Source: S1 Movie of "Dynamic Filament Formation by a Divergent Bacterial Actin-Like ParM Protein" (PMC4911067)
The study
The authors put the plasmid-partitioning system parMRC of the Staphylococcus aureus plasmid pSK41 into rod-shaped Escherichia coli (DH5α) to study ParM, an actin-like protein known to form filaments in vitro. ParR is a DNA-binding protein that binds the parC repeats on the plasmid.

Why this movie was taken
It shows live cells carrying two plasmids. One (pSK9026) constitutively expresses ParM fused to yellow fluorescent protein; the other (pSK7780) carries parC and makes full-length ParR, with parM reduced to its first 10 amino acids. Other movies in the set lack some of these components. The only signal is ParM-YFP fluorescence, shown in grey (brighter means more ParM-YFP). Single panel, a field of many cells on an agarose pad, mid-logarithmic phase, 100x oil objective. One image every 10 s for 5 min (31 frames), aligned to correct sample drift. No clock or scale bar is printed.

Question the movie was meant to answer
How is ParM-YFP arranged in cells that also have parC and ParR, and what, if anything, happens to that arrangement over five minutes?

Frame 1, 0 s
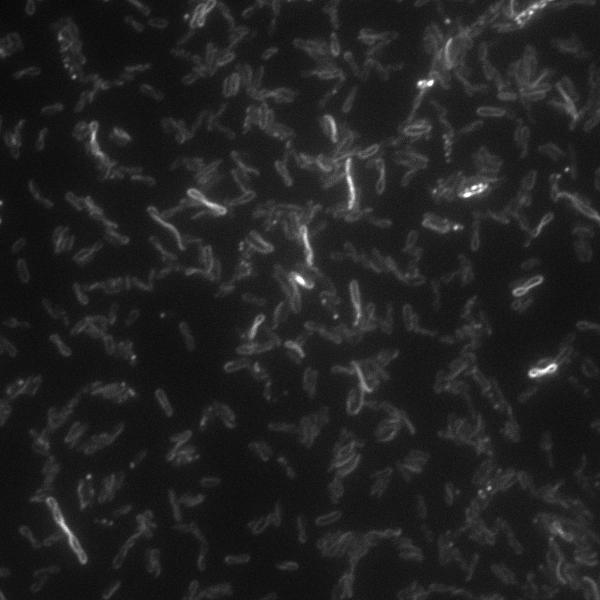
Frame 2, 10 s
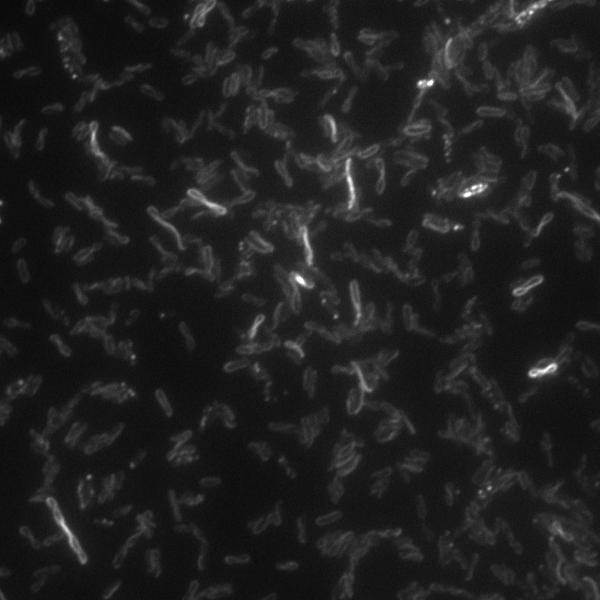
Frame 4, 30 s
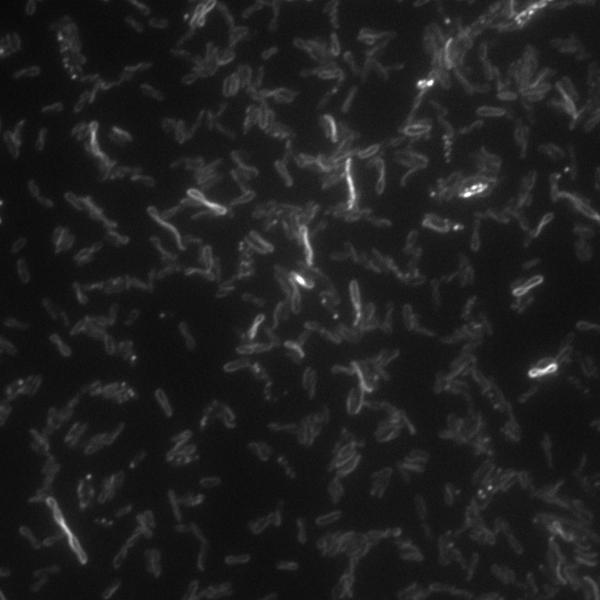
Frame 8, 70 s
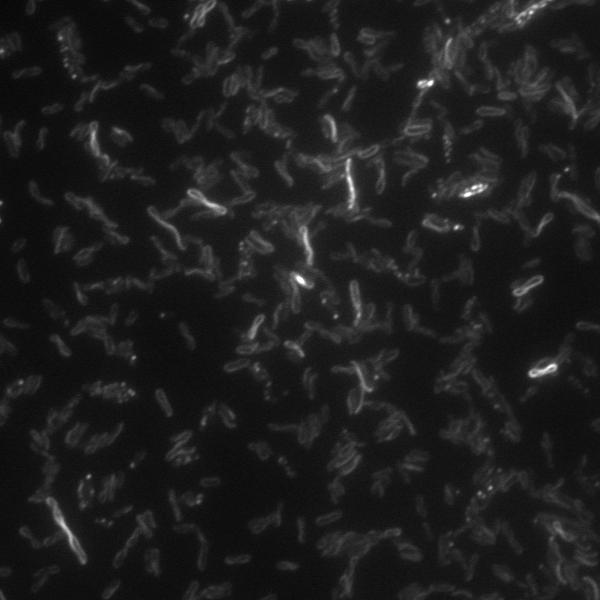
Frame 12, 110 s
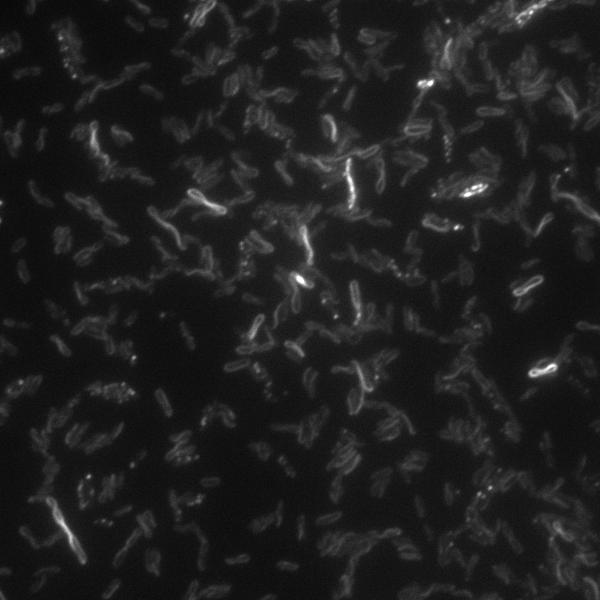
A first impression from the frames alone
ParM-YFP strand alternates between straight and buckled shapes inside a still cell. Frames: the strand goes repeatedly from straight (90, 170, 200, 260 s) to arched, hooked or kinked (110-120, 160, 210-220, 290 s), often within one 10 s step. The cell body keeps its place and nearby foci stay fixed. Known: a filament that grows while held at both ends buckles, and actin-like filaments can lengthen on this time scale. Inference: the strand may lengthen until it presses on the envelope, buckle, then shorten or slip. It keeps recovering without the full collapse expected of an R1 spindle. Random bending, sliding, or turning out of the focal plane are alternatives. At 10 s sampling the true rhythm could be faster than it looks.

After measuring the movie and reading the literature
Bacterial filaments keep changing shape in still cells
In E. coli carrying the whole staphylococcal plasmid-sorting system, ParM filaments in most of the cells measured changed shape over five minutes while the cells stayed still, as the authors already report, but the rhythmic straight-to-buckled cycle described for one cell could not be found.

The decisive tests for buckling (sub-second imaging, z-stack, marked envelope and plasmid) cannot be run on this movie, and the runnable ones do not support a cycle. The first reader saw a strand in a small dim cell alternate repeatedly between straight and bent, and suggested growth against the envelope. The location fits several cells. None follows the timetable: 0 of 57 strictly, 0 of 15 below the centre by permutation (best p 0.114), and 0 of 7 candidates are periodic beyond correlated noise.

The general behaviour is real. Cells stay put (drift at most 0.3 px) while structures inside them go from S-bends, loops and bands to hooks, arches and sigmoids. The bending index varies by more than 0.12 px in 48 of 59 cells, and in 32 of 43 in S8, where the complete system is rebuilt. In the four movies missing a component the count is 31 of 180, so controls are quieter but not silent. With length and contrast matched, main cells vary more in 47 of 52 pairs. In these movies, then, shape change goes with the complete partition system.

What causes each bend is untested. My first idea, that switches are projections of looped bundles, covers only part: 13 of 59 cells are clearly two-stranded, and 34 single-strand cells still change shape. Growth-driven buckling should make contour length rise with bending; simulated strands show the measure detects this for arches of 3-5 px but not for smaller ones. The observed median correlation is 0.15, against -0.06 to 0.11 in controls. Counting against me, the upper tail is slightly heavier: r above 0.4 in 16 of 59 cells versus 27 of 180 controls (p 0.0496, uncorrected), and r above 0.57 in 7 of 59 versus 10 of 180. One candidate gives 0.61 and another -0.56. A minority of buckling strands is therefore not excluded.

The paper already states the main point: curved filaments remodelled in all cells viewed, without catastrophic disassembly, with curved or figure-eight shapes and bleach recovery only with parC/ParR. Figures 1 and 2 show constructs and plasmid stability only. In another bacterium, AlpC filaments move along the membrane or curl into the cytoplasm, and an ATPase mutant is static. The finding is a selected instance of the paper's headline result, plus a mechanical idea this movie can neither establish nor fully exclude.

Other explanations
1. Growth-driven buckling against both ends (about 10%). Needed tests: faster imaging, z-stack, marked envelope and plasmid; none can be run. The runnable test is whether contour rises with bending. Simulated growing strands with fixed ends give r 0.28, 0.57, 0.80 for arches of 1.5, 3, 5 px; fixed-length bending -0.12 and -0.81 (3, 5 px); rigid 0.18. Median r: main 0.15, S8 0.12, controls -0.06 to 0.11; single-strand cells 0.12 and 0.13. Against my reading: r>0.4 in 16/59 main cells vs 27/180 controls (p=0.0496, uncorrected), and r>0.57 in 7/59 vs 10/180; main vs control r distribution p=0.08. Candidate cells reach r=0.61 (262,450), 0.51 and 0.46, but (330,518) gives -0.56. S8 shows less excess (r>0.4 in 8/43). A minority of cells could therefore be buckling; the test has little power for small arches.
2. Bending, sliding or rotation of a strand of constant length (about 12%). r<-0.4 in 6/59 main, 4/43 S8 and 19/180 controls: no excess. Rotation out of plane is untested.
3. Noise, bleaching, focus or compression producing all changes (about 3%). Contradicted by matched controls, though noise and frame selection may explain the reader's exact timetable, and 31/180 control cells also exceed 0.12 px.

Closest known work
PMC4911067 (source, opened): same filaments, same movie, same remodelling. Left as new: only counts of the shape change, not a new phenomenon.
PMC4446434 (opened at matching passages): AlpC-CFP long curved filaments in Corynebacterium glutamicum at 5 s intervals; some move along the membrane, 'other filaments curl into the cytoplasm'; the D301A mutant is static and bleached filaments recover. Same kind of motion; different protein, host, and overproduced.
PMC5539076 (opened at matching passages): describes AlfA treadmilling and adapter-dependent AlpC assembly in vitro; no in-cell buckling in those passages.
The original in-cell R1 ParM work was not returned by search and is not used as a test.

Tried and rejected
Stated timetable (0/57 strict; 0/15 p<0.05). Periodicity (0/7). Contour-bend correlation: near control level in the median, slight excess in the tail, with simulated cases. Loop projection as the general cause: narrowed (13/59). Drift, focus and bleaching as cause of all motion, and cell length or contrast as the cause of the control difference. A check returned no output and a check stopped after three movies; both were completed in later, smaller calls (22, 23, 27, 28). S5-S7 were sampled at 40 cells each and S2 at 60.

